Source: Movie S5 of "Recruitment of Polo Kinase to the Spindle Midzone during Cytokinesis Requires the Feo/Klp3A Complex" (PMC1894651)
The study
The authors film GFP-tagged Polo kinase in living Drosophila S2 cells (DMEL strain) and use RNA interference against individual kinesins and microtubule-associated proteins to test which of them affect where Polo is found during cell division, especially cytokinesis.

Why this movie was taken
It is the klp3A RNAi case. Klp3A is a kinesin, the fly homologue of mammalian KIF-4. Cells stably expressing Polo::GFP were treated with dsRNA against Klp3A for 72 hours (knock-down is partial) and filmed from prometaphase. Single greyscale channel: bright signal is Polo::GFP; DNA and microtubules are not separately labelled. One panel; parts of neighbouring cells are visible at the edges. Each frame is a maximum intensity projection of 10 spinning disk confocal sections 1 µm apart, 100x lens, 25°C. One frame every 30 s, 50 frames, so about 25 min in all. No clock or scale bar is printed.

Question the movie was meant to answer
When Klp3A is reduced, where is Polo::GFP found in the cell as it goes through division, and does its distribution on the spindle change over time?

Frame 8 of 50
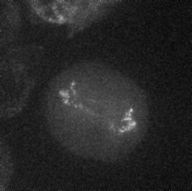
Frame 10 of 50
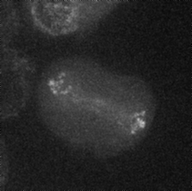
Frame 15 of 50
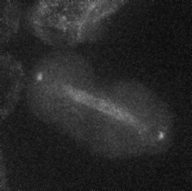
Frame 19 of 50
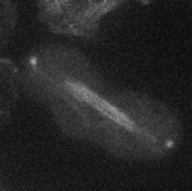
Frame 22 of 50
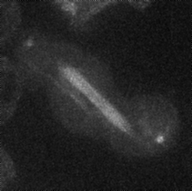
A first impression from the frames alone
Polo briefly peaks at the midzone, then evens out along a long rod. In frames 12 to 13 Polo is strongest in a short zone near the bundle's middle. By frames 15 to 19 the same bundle is almost uniformly bright along a long rod. According to the notes, the control band strengthens over the same minutes. This suggests the depleted cell can start focusing Polo at the midzone but cannot keep it there. Klp3A might therefore be needed to maintain or limit the overlap, with initial recruitment largely spared. Residual Klp3A giving a short-lived focus is an alternative. So is a narrowing or crossing of bundles that only looks brighter in projection.

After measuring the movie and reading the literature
Polo's mid-spindle focus starts but never builds
In the single filmed cell with reduced Klp3A, Polo kinase makes a weak spot at the middle of the division spindle on time, but the spot fails to grow as it does in three comparison cells and soon stops standing out as Polo coats the neighbouring microtubules, a coating the paper already describes.

What cannot be tested comes first. There is one klp3A RNAi movie, with no Feo, tubulin or Klp3A label, so the cause of what follows is open.

In normal fly cells Polo kinase first gathers in a tight band where microtubules from the two poles overlap, and later also coats the rest of the central spindle. The source paper reports both steps, and says that reducing Klp3A leaves little or no Polo in the band in all 7 cells. The first reader saw a brief bright zone that evened out and proposed that Klp3A is needed to keep Polo there.

The bright zone is real in this one cell. Integrated across the bundle, Polo at the middle exceeds the flanks 1.25 to 1.8 times in frames 10 to 14, within 3 pixels of the midpoint. Frames 10 to 13 hold for four measurement settings; frame 14 does not always. Narrowing or crossing of bundles does not explain it.

It then fails to build. Counted from first detection, the excess over the flanks is 158, 234, 152 and 198 units in successive frames. In the slower control it is 264, 481, 721 and 1380, and in the Pav-depleted cell 218, 385, 464 and 860; the other control is higher still. Growth of the focus is seen in 3 of 3 comparison cells with Feo and Klp3A intact. Early recruitment may therefore be fairly spared, as the first reader suggested, though the controls differ five-fold from each other.

Why it disappears is less clear. The middle does not lose Polo overall: its signal rises from about 400 to above 800 while the flanks rise faster, 244 to 750. Flanks rise in the three comparison cells too, and the Pav-depleted cell also flattens late. So much of the evening-out is the known second phase. Yet the excess over immediate neighbours is gone by frames 20 to 21 in all four settings. Either the focus is lost, or a central dip in the coat, as seen in the Feo-depleted cell, hides it.

The best account is a midzone pool that starts but does not build, perhaps thanks to leftover Klp3A, overtaken by a coat that does not need Feo. Later work ties Polo on central spindle microtubules to Map205; applying that here is inference. A spreading overlap remains possible, since human cells lacking KIF4A have longer PRC1 streaks.

Figure 2 already shows the faint stretch at 4 minutes and the even rod at 6; Figures 1, 3, 4, S1 and S2 do not test it. What is added is a time profile from one cell.

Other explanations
1. True failure to maintain the focus or a spreading overlap (first reader). For: contrast gone by frames 20-21 in 4 of 4 settings; early excess within about two-fold of S1 and pav, so initiation may be fairly spared; human KIF4A loss lengthens PRC1 streaks. Against: absolute midzone Polo rises overall and total bundle Polo rises fourfold (frames 10-21), so redistribution of existing Polo cannot be the whole cause; pav S3 also flattens late. Needs Feo plus tubulin in depleted cells, not available. 30% that this contributes.
2. Bundle narrowing or crossing in projection. Against: survives width integration and four settings; stays at the midpoint for five frames. 7%.
3. Noise, focus shift or scaling. Against: five consecutive frames, positional comparison. 3%.
4. Remnant kinetochore signal. Against: appears at the equator after chromosomes have separated. 3%.
Rivals overlap, so figures need not sum to 100.

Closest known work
Nearest: PMC1894651 (source, opened). Same cell, same movie, two-phase Polo, little or no midzone Polo after klp3A RNAi, the sequence visible in Fig. 2. Left as new: only the time profile, in one cell, showing the focus starts but does not build.
PMC11682627 (opened at passages): central spindle microtubule Polo depends on Map205 and PP2A-Tws, midbody core on Feo. No Klp3A depletion in passages read.
PMC8098747 (opened at passages): KIF4A depletion lengthens PRC1 and MKLP1 streaks in human RPE-1 cells, citing Zhu and Jiang 2005 (not opened). Not Polo.
PMC6616649 (opened at passages): in vitro KIF4A sets PRC1 overlap length. No Polo in passages read.
PMC2680336 (abstract only): Plk1 delivery to the human midzone.

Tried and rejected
Projection crossing or narrowing: rejected with width integration at four settings.
'The focus is simply swamped and never lost' (my first reading): weakened, because local excess vanishes by frames 20-21.
'A tenth of control': narrowed to peak values against S1 and S2; early values are much closer.
Persistent focus in frames 16-19: ambiguous; averaged remnant +133 v +116 near the rod end.
Feo movie as a clean negative: cautious, its early signal is low. In frames 17-18, matched for total bundle signal, excess is -103 and -20; but frame 20 shows +72 (z 2.0), which goes the other way.
S1 poles were interpolated from three frames and its onset (about frame 89) was estimated from sparse views, so alignment by first detection is safer.
Search for Polo with Feo/Klp3A RNAi: no closer report.

